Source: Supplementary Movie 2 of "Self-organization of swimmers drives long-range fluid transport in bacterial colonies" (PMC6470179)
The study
The authors grow colonies of flagellated bacteria on soft agar, in which most cells have become sessile but some remain motile, and study how the motile cells behave and what they might do for the colony.

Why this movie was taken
It follows individual cells at the edge of a Proteus mirabilis colony, where cells are too crowded to track easily if all are visible. GFP-expressing cells (strain KAG108, BB2000 background) were mixed with unlabelled wild-type BB2000 at 1:2000 before inoculation, so each bright rod or spot is a labelled cell and the dark space between them can hold many unseen cells. The colony grew on 0.6% LB agar at 30 °C and about 85% humidity for about 24 h. Single panel, wide-field GFP fluorescence, seen from one fixed field; out-of-focus cells look blurred. The colony edge is not marked in the frames. The printed clock runs from 0.0 to 16.8 s, about 0.2 s per frame. Scale bar 20 µm.

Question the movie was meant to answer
How do individual cells move near the colony edge, in which directions and how fast, and does this differ from place to place?

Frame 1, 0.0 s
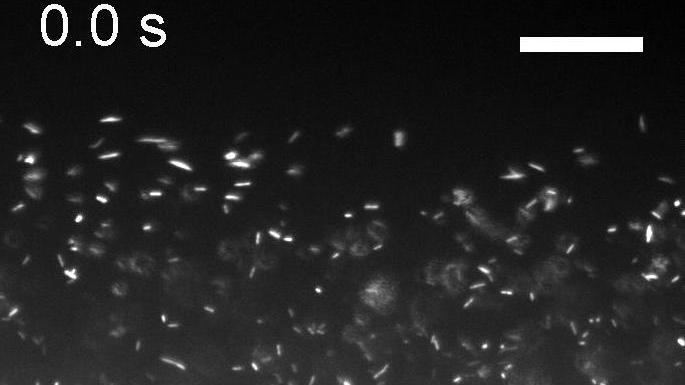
Proteus mirabilis is a rod-shaped bacterium that swims with many flagella distributed over its body, each turned at its base by an ion-driven motor. In a day-old colony on soft, moist agar, most cells have settled into a dense sessile mass, while a minority still rotate their flagella and can move through whatever fluid film or gaps remain. GFP-labelled KAG108 cells sample this crowd among many unseen wild-type neighbours, so their tracks will test whether motility differs between the rim and the interior, and whether rim cells share a direction.

At this moment the labelled cells end at a ragged front. With so few cells labelled, this need not be the colony's edge: unlabelled cells, an empty fluid film or bare agar could lie beyond. Most sharp rods are only about 2–5 µm long, so these look like short vegetative cells rather than swarmers, which Proteus grows to more than 10 µm on firmer surfaces (PMC6786863). Many of the outermost rods lie roughly parallel to the front, most clearly on its left half, while deeper cells point in mixed directions. That fits either sideways swimming along the rim or passive alignment by crowding. Deeper in, hazy discs and rings are out-of-focus cells, showing that the colony is many cells thick there. One frame cannot separate motile cells from sessile ones.

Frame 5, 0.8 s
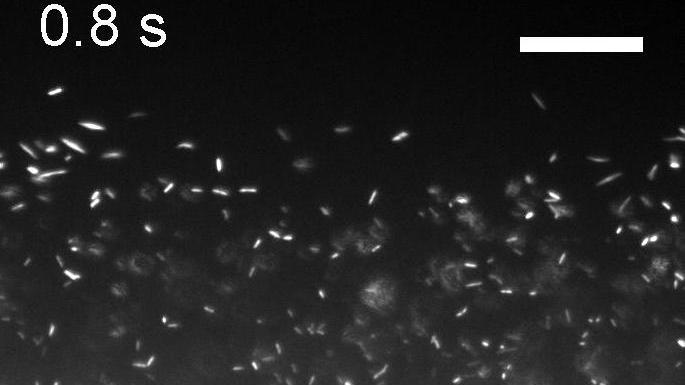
Motile *Proteus* cells are swimming along the colony rim, mostly in one shared direction. On the left half of the front, several bright rods each travel about 16–20 µm in 0.8 s or less, roughly 20–35 µm/s. They keep the colony interior on their left (as imaged), and rods at the right rim head the same way. That favours sideways swimming over passive crowding for the aligned rim cells. Probably flagellar thrust drives them through a thin fluid film that confines them to the edge, although flow could carry them too.

Motility differs sharply nearby. Around 10 µm inward, many cells only pivot or creep by a few micrometres, and most deeper rods hold their places, as expected of sessile cells. Two exceptions swim some 30–40 µm behind the front: one follows a curved path of nearly 9 µm at about 7–15 µm/s, and another runs about 7 µm before stopping. A few motile cells are therefore still embedded in the sessile interior. A few mid-rim cells also barely advance, so the current does not sweep every labelled cell equally.

One rod turns outward past the labelled front, so fluid must extend at least several micrometres farther out.

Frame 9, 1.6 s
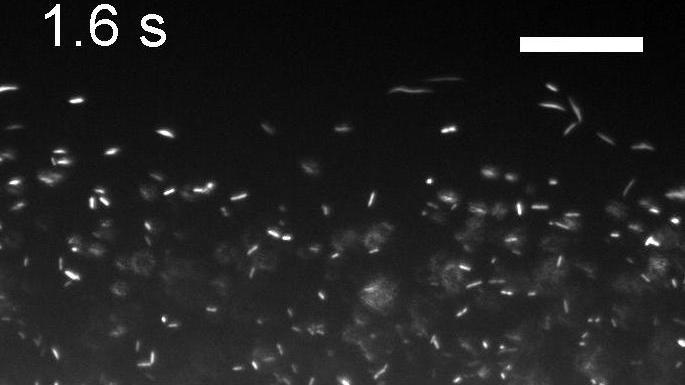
Motile *Proteus* cells keep streaming along the rim, interior on their left, and several have now spread into the outermost film. On the right, two rods head outward, then turn and run along what is probably the film's outer limit. One nearly pauses there before both cover about 9–12 µm in 0.2 s, roughly 45–60 µm/s, faster than I estimated earlier. Their thin, stretched outlines are therefore likely motion blur, not long swarmer cells. More rods follow outward behind them.

Swimming is intermittent. One rod left of centre pivots almost in place, then travels along the rim at about 20 µm/s, perhaps as its flagella re-bundle. Another near the middle goes the opposite way, about 8 µm in 0.8 s, while nearby out-of-focus cells stay put. A uniform flow would not do this, so self-propulsion is favoured, although local eddies remain possible.

Most deeper cells still only wobble or hold position, so rapid travel remains concentrated at the rim. The curving interior swimmer at left goes on about 5 µm farther inward, so the sessile mass still leaves it room to move.

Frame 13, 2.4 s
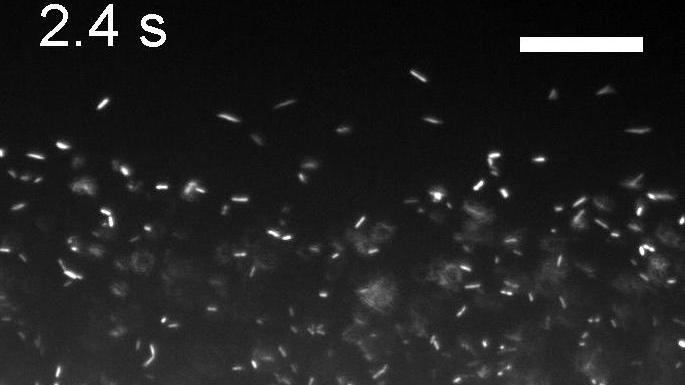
The rim current continues, and motile *Proteus* cells now also appear to leave it by turning back into the crowd. The two fast outer rods keep running with the interior on their left, but one nearly stalls, then resumes at roughly 50 µm/s, while its partner slows to about 25–35 µm/s. Their outlines shorten as they slow, supporting motion blur. Two rods follow from the right along nearly the same outer limit, so the film probably guides them.

Nearer the middle, a rod pivots, swims about 9 µm inward at roughly 25 µm/s and stops among the crowded rim cells. Another slows steadily as it approaches. Crowding or friction may trap them, or their motors may be pausing. At left, two rods go several micrometres against the stream and turn sharply, while a neighbour cruises at about 20 µm/s.

A defocused cell beneath or above the stream stays put as rods pass, again arguing against a uniform flow, unless it is stuck. Deeper cells remain largely sessile.

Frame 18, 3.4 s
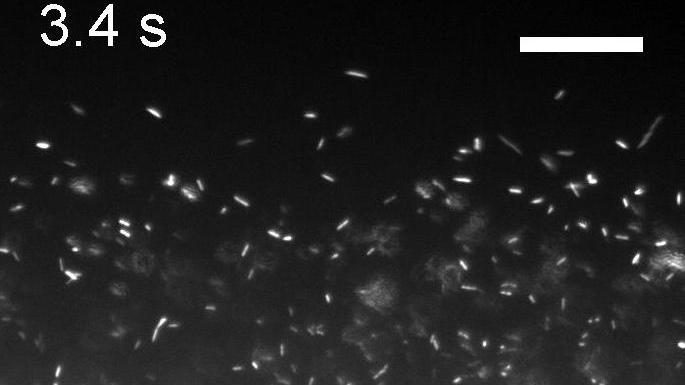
The outer film now clearly carries swimmers with different fates. On the left, two *Proteus* rods run steadily with the stream at about 40 and 33 µm/s. A neighbour in the same film noses outward, swings round and covers about 8 µm against them, which strongly favours flagellar self-propulsion over a uniform current.

Others stop and restart. One of the two rods I called followers on the right did not follow; it pivots in place throughout, perhaps held by contact with the agar while its flagella still turn. The leading outer rod stalls briefly, then gathers speed to about 17 µm/s. Its partner slows from about 38 µm/s past a stationary, defocused cell and halts just beyond.

Deep in the colony at left, a rod about 4 µm long slides roughly 4 µm toward the rim within 0.6 s, then stops near a neighbour. Some motile cells therefore persist among sessile ones, probably moving through gaps that limit each run.

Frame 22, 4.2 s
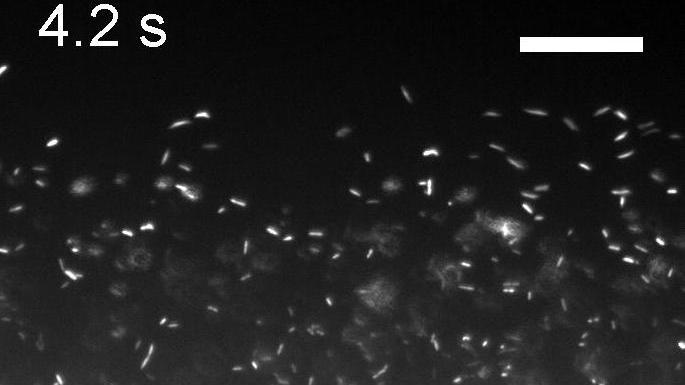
Swimming is not confined to the plane of the sharp rim cells. A large, hazy out-of-focus signal, probably one or a few *Proteus* cells above or below that plane, crosses about 27 µm along the colony at roughly 34 µm/s, in the rim stream's direction. In-focus cells along its path stay put, so fluid probably extends over or under this crowd. This qualifies my first note: such haze can also mark moving cells.

In the outer film at left, the leading rod speeds from about 30 to 55 µm/s, slows, and passes the upstream rod, still advancing at about 10 µm/s the other way. The halted partner has restarted. On the right, the pivoting rod appears to break free and join the stream at nearly 30 µm/s, while more rods crowd into the film, fitting temporary surface contact.

Deep at left, the rod that stopped beside its neighbour backs away about 5 µm. Other peritrichous bacteria escape confinement by moving their flagellar bundle to the other pole; this may be similar.

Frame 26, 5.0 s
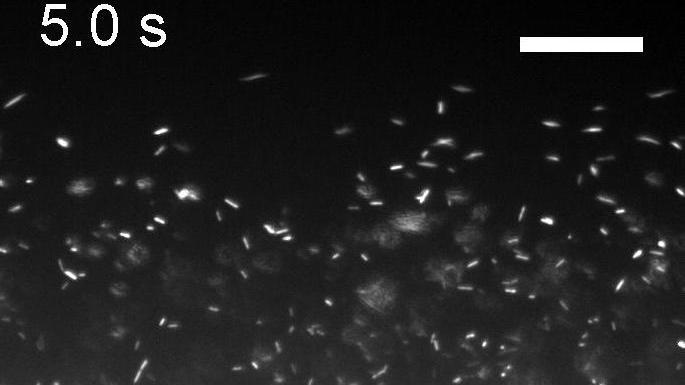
Stop-and-go motility now shows up at several depths. The hazy signal keeps moving with the stream at about 33 µm/s until 4.6 s, then abruptly slows to around 6 µm/s. The fluid I proposed over or under the crowd therefore does not carry its cells steadily.

In the outer film nearby, two *Proteus* rods slow from about 35–45 to 10–15 µm/s as they near the middle, and one almost stops. Another leaves the crowded rim at nearly 30 µm/s, then also slows. Two bright rods there barely advance, so obstruction or a thinner film is possible, as are changes in flagellar drive. Farther along the film's outer limit, a rod nearly stalls, then reaches about 60 µm/s, if it is the same cell.

At left, one rod cruises at about 35 µm/s. What is probably the earlier upstream swimmer turns inward and rejoins the stream. Deep at left, the rod that backed away retreats about 3 µm more, then stops, consistent with short, confined runs.

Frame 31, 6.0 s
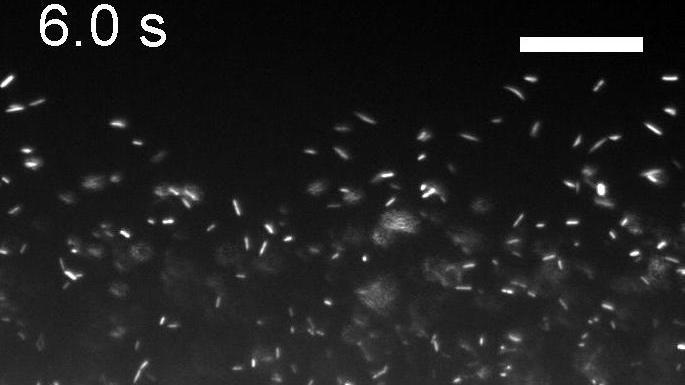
Surface contact and crowding set each swimmer's speed, so *Proteus* cells in the same film keep very different paces. At left, an outer rod runs with the stream at about 45 µm/s for 0.6 s and overtakes a bright neighbour that slows from about 11 µm/s almost to a stop, then creeps on. Near the middle, another swimmer slows to about 12 µm/s as it meets a stationary, defocused cell, in the region where rods bunched before.

On the right, swimmers turn both ways. A bright rod enters the film at nearly 30 µm/s, then curves inward to the crowded rim, where its short outline suggests it has tipped up or overlaps another cell. Another curves outward, accelerating from about 15 to 28 µm/s. If I have linked the frames correctly, one outer rod reverses, runs about 12 µm against the stream and nearly stops at the film's limit.

The large hazy signal has now halted. Below the right rim, one bright spot resolves into two rods sliding apart slowly, probably overlapping neighbours rather than dividing cells.

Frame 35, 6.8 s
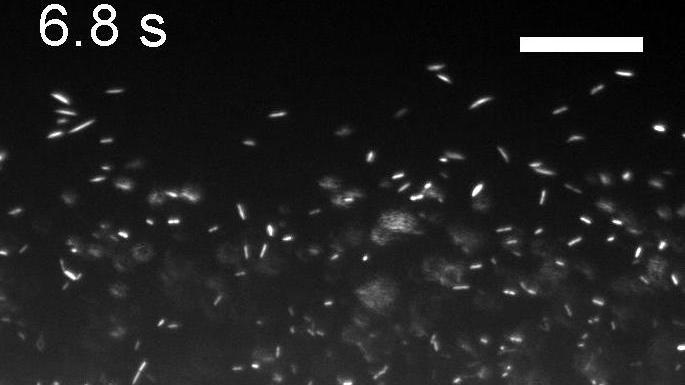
A local countercurrent has appeared in the outer film at left, so the rim does not enforce one swimming direction. Three *Proteus* rods advance against the stream at about 10–16 µm/s, and a fourth, if linked correctly, follows at about 30 µm/s. Another rod passes within a few micrometres the other way, and just inward two bright cells still drift with the stream. Probably these cells have turned at the film's limit; a small eddy could help carry them, but opposite tracks this close favour self-propulsion.

On the right, the short, bright rod I suspected was tipped up or overlapping lengthens and swims off along the rim, about 20 µm in 0.8 s, so its halt was temporary. Farther out, a swimmer accelerates from about 22 to 52 µm/s, then slows, and passes a rod that pivots in place, probably held by surface contact.

Deeper cells and the halted hazy signal barely move.

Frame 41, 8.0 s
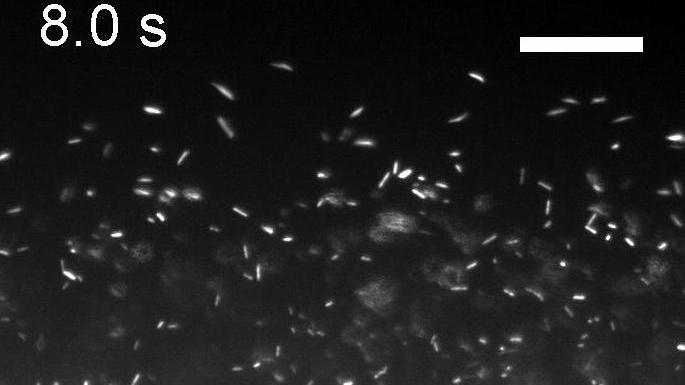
The rim countercurrent persists and now resembles part of a loop. In the outer film at left, three *Proteus* rods keep moving against the stream at varying speeds, about 10–30 µm/s. The innermost of the leading pair then turns inward, while another rod passes closer to the colony with the stream at about 13 µm/s. A local eddy is therefore more plausible than I allowed, although the unequal speeds still point to flagellar propulsion.

Near the middle, two rods running together along the film's outer limit part ways. One continues with the stream at roughly 15–30 µm/s. The other nearly stalls, reorients and swims inward, perhaps because its flagellar bundle briefly loosened.

Crowded rim cells keep recruiting swimmers. A bright rod pauses and turns among them, accelerates to about 25 µm/s, then slows to about 12 µm/s as it joins a bunch of differently oriented rods. Most deeper cells and the large hazy signal hold their places.

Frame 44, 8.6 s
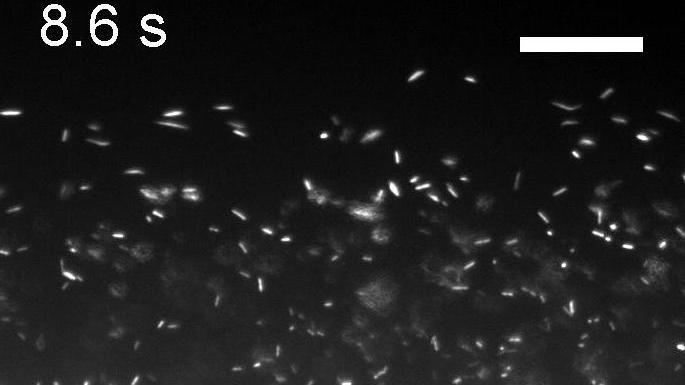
The rim countercurrent breaks up. At left, one upstream *Proteus* rod pauses, then runs back with the stream at up to about 33 µm/s, passing within about 2 µm of another that creeps the opposite way at roughly 5 µm/s. A third turns inward and slows almost to a stop. A lasting eddy now looks less likely than I suggested; individually steered, flagella-driven swimmers fit better. Nearer the right, a rod, if linked correctly, swims upstream at about 30 µm/s while two others go downstream, the leader slowing from about 24 to 9 µm/s and the follower closing on it.

Below the middle rim, a large hazy signal that had been nearly stationary separates. One part moves off downstream at up to about 18 µm/s and becomes more compact, probably nearing focus, while the other stays. At least two cells at another depth were therefore overlapping, and one was only paused. Deeper cells mostly hold position.

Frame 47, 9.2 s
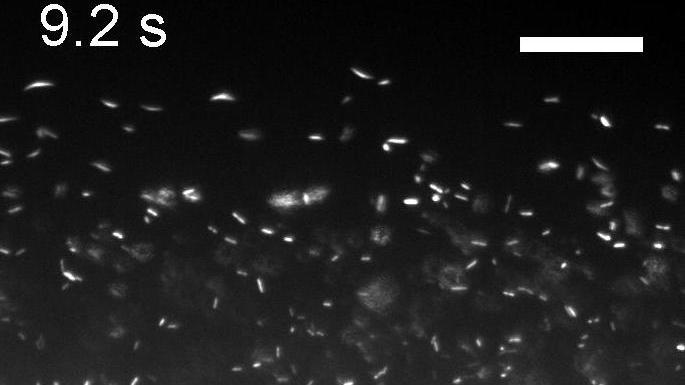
The haze below the middle rim now shows *Proteus* cells moving in separate layers. The hazy swimmer continues downstream about 12 µm, slowing from nearly 30 to about 14 µm/s, and crosses a stationary hazy neighbour and a sharp rod that only pivots. Swimmer and neighbours must lie at different depths, with fluid enough between them for swimming. The swimmer stays blurred, so my suggestion that it was nearing focus is not supported.

Upstream swimming also persists in the outer film. At left, the former creeper holds about 13 µm/s against the stream while a rod that started within 2 µm of it leaves downstream at 40–50 µm/s. One shared flow could not easily drive both, so flagellar propulsion is favoured again. Just inward, another rod drifts slowly upstream and blurs, probably changing depth.

At the film's outer limit, a follower curves and speeds to about 33 µm/s, closing on a leader at 13–18 µm/s. Most deeper cells remain in place.

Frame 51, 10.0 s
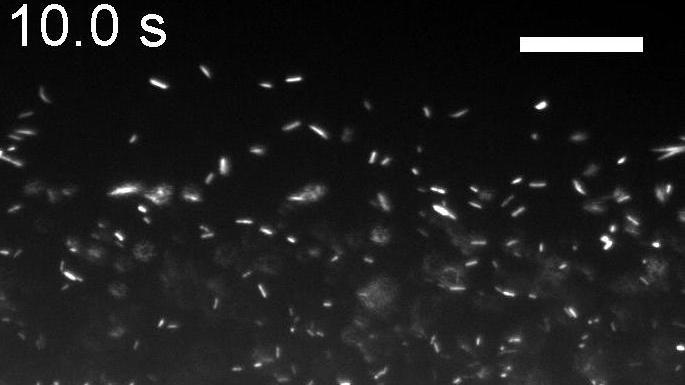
Depth now decides who obstructs whom: the hazy *Proteus* swimmer speeds up again, from about 25 to 37 µm/s. It runs some 26 µm downstream, straight across two defocused cells that keep their places. It ends narrower and sharper, so it is probably climbing or sinking toward focus after all. As it passes, a sharp rod beside one of these stationary cells swings outward and edges about 4 µm away. Its slow start came earlier, so independent escape is as likely as a push from the passing cell's flow.

In the outer film, one rod turns through nearly a right angle and swims inward, slowing from about 20 to 10 µm/s as it nears the crowded rim. Along the film's outer limit, two rods run upstream, slowing to about 20–25 µm/s, while two others come downstream toward them. Opposite tracks along one boundary suggest that it guides cells without dictating direction. Deeper cells stay put, apart from a few that pivot.

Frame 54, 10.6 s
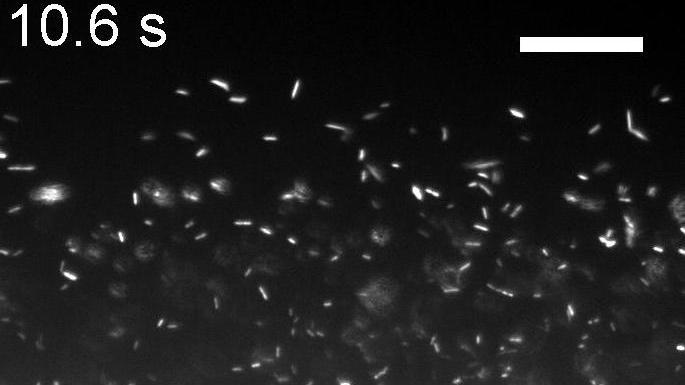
Depth changes now visibly couple swimming and stalling in *Proteus*. The rod that turned inward creeps on at about 6 µm/s, and its sharp outline dissolves into a haze beside two stationary defocused cells. It has probably tilted or slid into their layer, so some hazy "sessile" cells may be recently stalled swimmers. The larger hazy swimmer slows from about 30 to 10–15 µm/s and runs over two faint hazy cells that were already lying in its path. Their signals merge, so its broader outline need not mean another change of depth. The sharp rod it passed earlier swims about 5 µm farther outward at roughly 15 µm/s and nearly stops. It does this after the swimmer has gone and is not drawn downstream, which points to its own propulsion.

In the outer film, an upstream rod at about 13–20 µm/s passes within roughly 2 µm of a downstream one that slows from about 24 to 14 µm/s, again favouring self-propulsion. Farther right, another downstream rod decelerates from about 14 µm/s to a halt and pivots, with no visible labelled cell blocking it; surface drag, an unlabelled neighbour or loss of thrust could explain this. Deeper cells remain largely in place.

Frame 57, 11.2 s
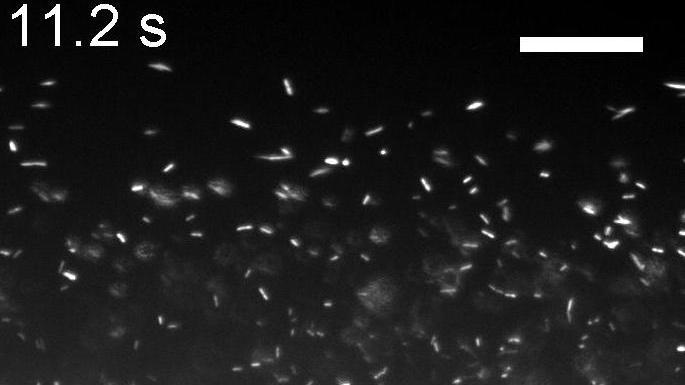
Each motile *Proteus* cell still sets its own pace in the outer film, and overtaking shows this directly. Near the middle, a rod runs downstream at roughly 50–60 µm/s, draws level with a brighter rod moving at about 25 µm/s, and ends some 9 µm ahead. Its streak fits motion blur. A third cell beside their path slows and shrinks to a round spot, probably tipping nearly end-on, without being swept along.

At left, one rod makes a tight U-turn from downstream to inward and upstream at about 10 µm/s. Its close neighbour accelerates from about 9 to 27 µm/s, then slows, drifting outward past the earlier front. The right-hand rod that had halted restarts within about 0.4 s and reaches roughly 20 µm/s downstream, so its stall was brief. A different rod, left of centre near the film's limit, lies crosswise to the rim and pivots almost in place, fitting attachment or surface drag.

The hazy swimmer picks up speed again and runs out of view, leaving behind the two faint stationary cells it had crossed. Most deeper cells stay sessile.

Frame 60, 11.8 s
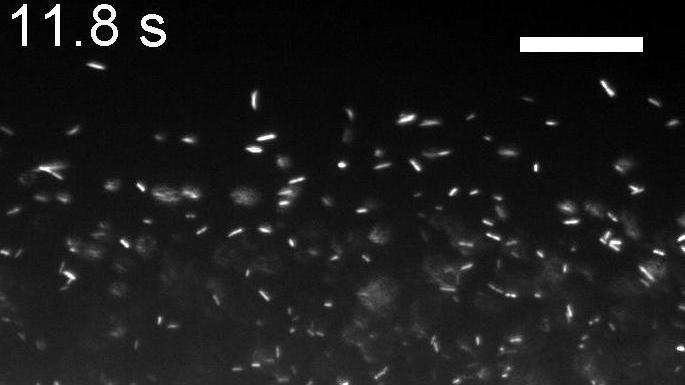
Drive and resistance still differ from cell to cell in the outer film, but one *Proteus* rod now hints at passive carriage too. Left of centre, it lies almost crosswise to the rim yet shifts downstream at about 6–10 µm/s, broadside rather than along its long axis. Flagella normally push a rod lengthwise, so fluid stirred by neighbours probably carries it, although a slow pivot on a surface could look similar.

Self-propulsion still dominates elsewhere. The overtaking rod holds about 60 µm/s for 0.6 s and reaches a rod that had been creeping upstream at 4–8 µm/s. The brighter rod it overtook peaks near 30 µm/s and passes within about 3 µm of another upstream swimmer. The round, probably end-on cell stays put as this neighbour leaves.

On the right, an arriving rod slows from about 35 to 7 µm/s at the film's limit and reorients. One hazy cell creeps upstream while hazy neighbours, and most deeper cells, remain in place.

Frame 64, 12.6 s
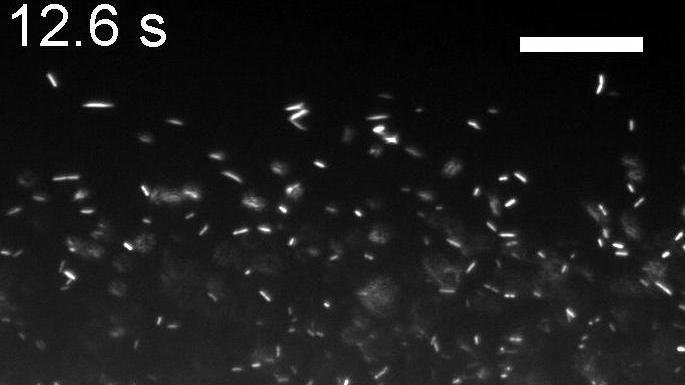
Individual turns and shifts in drive now explain the rim traffic better than passive carriage. The rod I thought was carried broadside, if linked correctly, swings parallel to the rim and goes upstream at about 10 µm/s, so its sideways shift was probably part of a turn. A second rod also turns upstream near it, while a third curves outward at about 16–23 µm/s and meets them. Nearby, a downstream *Proteus* cell turns outward, then runs along the film's limit at about 40–50 µm/s.

The round cell lengthens and creeps downstream at up to about 8 µm/s, supporting a tipped swimmer. From the crowded rim, a nearly still rod accelerates to about 23 µm/s past a hazy cell, which shifts roughly 1.5 µm; its flow may have nudged this neighbour, or both may be motile.

At the outer limit, one left-hand rod slows from about 22 µm/s almost to rest, while the right-hand arrival only pivots, fitting surface drag. Deeper cells mostly stay put.

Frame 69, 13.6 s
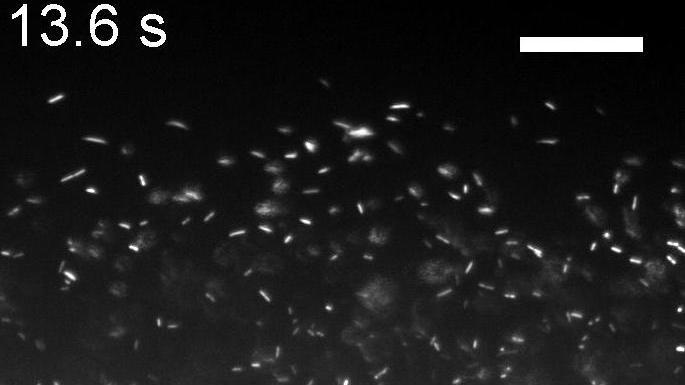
Pivoting and reversal let motile *Proteus* cells choose either direction along the rim. Three rods that had met in the outer film part ways: two swim upstream, one slowing from about 27 to 11 µm/s before picking up again and the other staying near 7–16 µm/s, while the third leaves downstream at a steady 20 µm/s or so. A shared flow would not separate neighbours like this, so individual flagellar drive is again favoured.

On the right, the rod that had only pivoted at the film's limit creeps away. If linked correctly, it then leaves upstream at nearly 40 µm/s, so its hold was temporary. Below its former position, a downstream rod accelerates to about 45 µm/s and draws level with another moving at 10–20 µm/s. At left, the stalled outer rod still mainly pivots.

The formerly round cell reaches about 20 µm/s, rounds up again and slows, supporting repeated tipping. Most deeper cells remain sessile.

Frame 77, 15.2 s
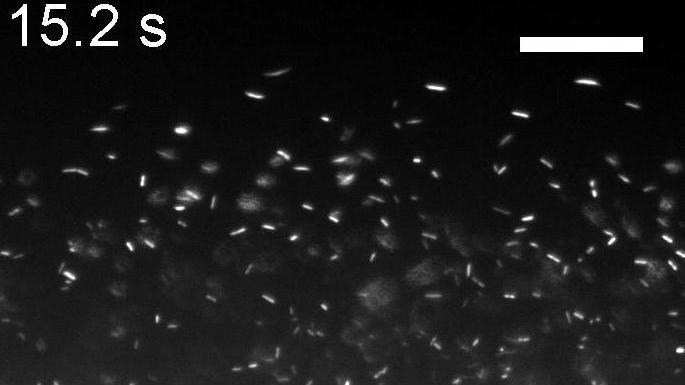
Motile *Proteus* cells again carry a countercurrent through the outer film, while other swimmers run the opposite way. On the left, an outer rod accelerates upstream from about 9 to 32 µm/s. A second, if linked correctly, makes a tight outward U-turn and follows at about 30–40 µm/s. Both stay within the outer limit that earlier swimmers had reached, so the fluid they use was probably already there. Nearer the middle, two rods leave the crowded cluster upstream, the inner one speeding from about 5 to 19 µm/s. On the right, probable downstream swimmers reach 50–55 µm/s, which fits individual flagellar drive better than one shared flow.

The formerly round cell lengthens and goes downstream at up to about 22 µm/s, then shortens again but keeps about 14 µm/s, so tipping need not mean stalling, as I had implied.

Two neighbouring hazy cells begin drifting downstream by about 3–4 µm, while another shifts roughly 1 µm upstream; weak local stirring or slow swimming could do this. Most deeper cells hold position.

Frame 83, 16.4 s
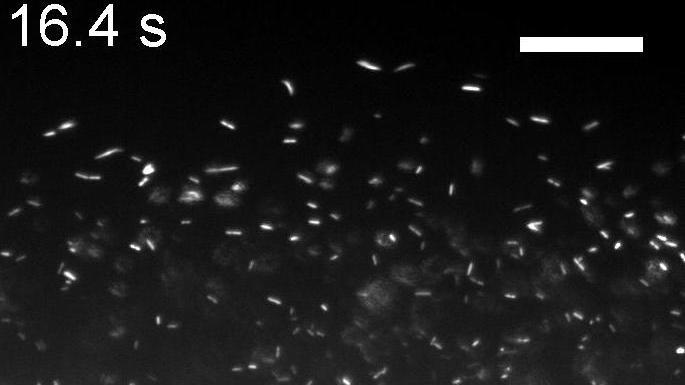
Encounters along the film's limit can stall motile *Proteus* cells, turn them or leave them unhindered. One rod, if linked correctly, accelerates downstream from about 26 to 70 µm/s, passing another that creeps upstream at only 5 µm/s. It then slows to about 6 µm/s as it meets the leading upstream rod, which had itself nearly stopped. The two slip past each other at roughly 13 and 27 µm/s, consistent with brief contact or drag. The second upstream rod peaks near 15 µm/s, then stops and pivots crosswise to the rim.

Below them, one hazy cell sharpens into a focused rod while slowing to a few µm/s, which shows a change of depth. A hazy neighbour swims downstream at 15–23 µm/s. Farther left, two adjacent hazy cells drift downstream together by about 4 µm, slowing nearly to rest; this parallel movement favours weak local stirring over independent swimming. Most deeper cells still hold position, so sustained motility remains mainly at the rim.

